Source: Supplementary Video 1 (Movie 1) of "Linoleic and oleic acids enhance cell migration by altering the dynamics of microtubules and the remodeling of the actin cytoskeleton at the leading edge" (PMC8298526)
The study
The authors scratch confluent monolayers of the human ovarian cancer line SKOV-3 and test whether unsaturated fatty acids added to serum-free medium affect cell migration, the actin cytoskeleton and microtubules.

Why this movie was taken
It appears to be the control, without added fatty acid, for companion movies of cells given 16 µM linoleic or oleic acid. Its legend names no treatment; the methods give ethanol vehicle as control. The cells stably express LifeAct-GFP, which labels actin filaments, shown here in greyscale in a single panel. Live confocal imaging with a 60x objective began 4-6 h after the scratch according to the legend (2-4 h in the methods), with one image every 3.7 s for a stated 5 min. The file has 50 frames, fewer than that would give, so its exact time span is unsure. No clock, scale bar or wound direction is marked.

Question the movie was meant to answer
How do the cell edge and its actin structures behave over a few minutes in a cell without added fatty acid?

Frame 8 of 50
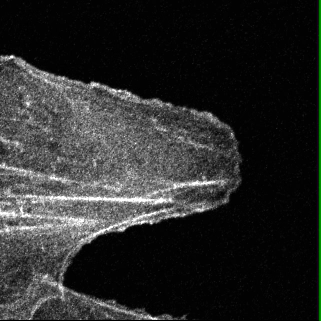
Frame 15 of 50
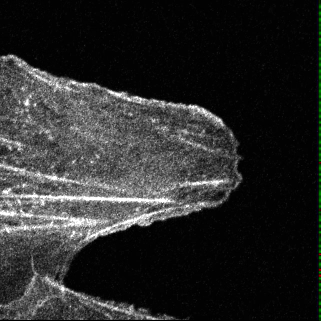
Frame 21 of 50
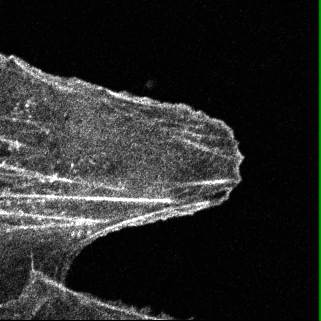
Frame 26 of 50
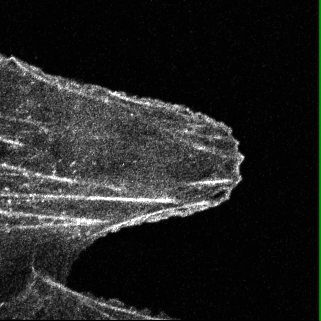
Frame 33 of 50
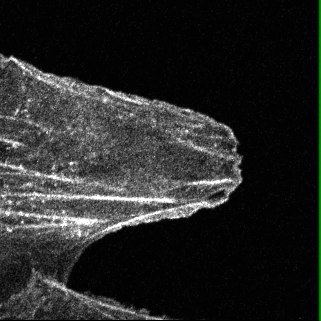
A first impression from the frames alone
The edge cable gains traceable length toward the tip while it splays and fades at the neighbour end, where the edge then kinks and spreads. The notes treat the cable and the creeping edge separately; together they suggest one event. In frame 1 the F-actin cable runs round the bay to the neighbour and toward the tip is traceable only about as far as the front of the central stress fibre. By frames 21-26 it is traceable well past that point, a gain of very roughly a third of the lobe's width, and it stays so. At the neighbour end, two or more thin parallel strands lie inside the arc in about frames 10-20, then the signal becomes weak, and from about frame 33 the smooth arc becomes a straighter thin edge with a bend where the strong cable leaves the margin. Established knowledge: a tensed cable between anchors holds a membrane in a smooth concave arc, and losing it can release the edge. Inference: the cable transfers its load from the cell-cell contact to tip and basal anchors, freeing the thin edge to spread. A focus shift toward the base could sharpen one end and dim the other, but would not by itself make a bend and a persistent outward displacement.

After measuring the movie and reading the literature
Edge cable firms at tip, edge creeps elsewhere
In one untreated cancer cell, an actin cable along a hollow edge becomes continuous nearer the cell tip while the thin edge at its other end dims and creeps outward about a micrometre, but a probable focus change in mid-movie and the lack of any tension measurement leave open whether the two are linked.

What cannot be tested comes first. The claim that load passes from the cell contact to the tip needs a cut or a tension or adhesion marker, and the claim that focus moved needs a z-stack. Neither exists. Everything below is one arc in one cell.

Seen at the tip: the sharp inner cable reaches x~165-170 at first and x~208 from frames 21-25, about a third of the lobe width. Its middle part brightens gradually from 109 to 143 before frame 20; the far part jumps to 183 at frames 20-23 and stays bright.

Seen at the neighbour end: fine strands exist from the first frames, so splaying has no clear start. The rim dims in two stages. Before frame 20 it loses 20-26% relative to the neighbouring cell, whose brightness is flat. From about frame 20 the neighbour and lobe body dim as well, and partly recover together (detrended r 0.87). By the end only about 6-12% of the rim's loss relative to the neighbour remains, or 11-18% relative to the body.

The edge moves out 7-9 px, just under a micrometre, far more than two control outlines, which shift +1.9 and -1.3 px. The advance is therefore not just focus. Its timing divides the arc. Near the contact it speeds up from 0.05 to 0.20 px/frame at frame 15 (13-17), after the selective dimming began, as the first reader's idea needs. Farther along, the edge already moved at 0.26-0.29 px/frame in frames 1-8, and the upper arc later slowed; only 11 of 18 rows are faster after their break. The straightening starts around frame 31.

My reading is slow creep plus moderate cable remodelling, exaggerated from frame 20 by a probable sinking focal plane. Near-simultaneous steps in the neighbour, lower tip margin and far cable support focus. Against it, the tip rim steps at 26, texture shows nothing, and the far cable does not follow later brightness. Load transfer is possible but unproved. The one comparable arc, in the linoleic acid movie, fades with its cell and partly beyond it (rim/body 1.9 to 1.4), yet is not released.

Fig 4a shows this field with a protrusion band at the concave edge, uncommented. All supplementary pages and the actin figures were viewed; text was read in passages. The nearest opened paper, PMC4510701, already describes cables and small lamellipodia together at concave wound edges. What is left is the order of events in a single arc, of low interest until repeated.

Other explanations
1. Load transfer releasing the edge (first reader), ~0.17. For: the arc dims selectively at about frames 9-19, the tip cable brightens in the same window, and near the contact the edge speeds up fourfold at frame 15 (13-17). Against: mid and upper arc advance at 0.26-0.29 px/frame in frames 1-8, before the fade; the upper arc slows later; only 11 of 18 rows are faster after; strands exist at frame 1; most relative rim brightness returns while the edge keeps moving; no load measured; the LA arc fades without release.
2. Focus alone, advance included, ~0.10. For: synchrony near 20. Against: selective dimming and advance before 20; control outlines move little.
3. Bleaching, ~0.03. For: part of the lasting fall, stress fibre 204 to 176. Against: regional, partly reversing, tip rim brightens.
4. Image drift or splice, ~0.02: 0.7 px drift, no jump.
5. Local thinning of the lamella as it spreads, dimming the inside by more than half: compatible with the best account, untested; ~0.03 as sole cause.

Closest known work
Nearest opened: PMC4510701 (passages): concave wound edges of MDCK sheets carry uninterrupted actomyosin cables coupled to focal adhesions, with small transient lamellipodia. Same: cable and slow creeping at a concave epithelial wound edge. Different: many cells, markers, traction; no one-ended fading. PMC4714978 (passages): thin arcs fuse into thick adhesion-anchored bundles in U2OS; like the tip-side consolidation, but during centripetal flow. PMC10482382 (passages): concave fronts assemble cables, mostly model. PMC12527913 (abstract only). Left as new: only the timing in this one arc, arc dimming and near-contact speed-up before tip-cable completion, cause untested.

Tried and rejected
My first draft said the rim does not dim selectively and the edge does not speed up; checks contradict both for the period before frame 20 and near the contact, and I withdraw them. Also: automatic cable-end threshold, unstable; absolute versus relative edge threshold gave similar advance; edge-step versus brightness-step r -0.29, weak; texture as focus measure, uninformative; drift/splice rejected.

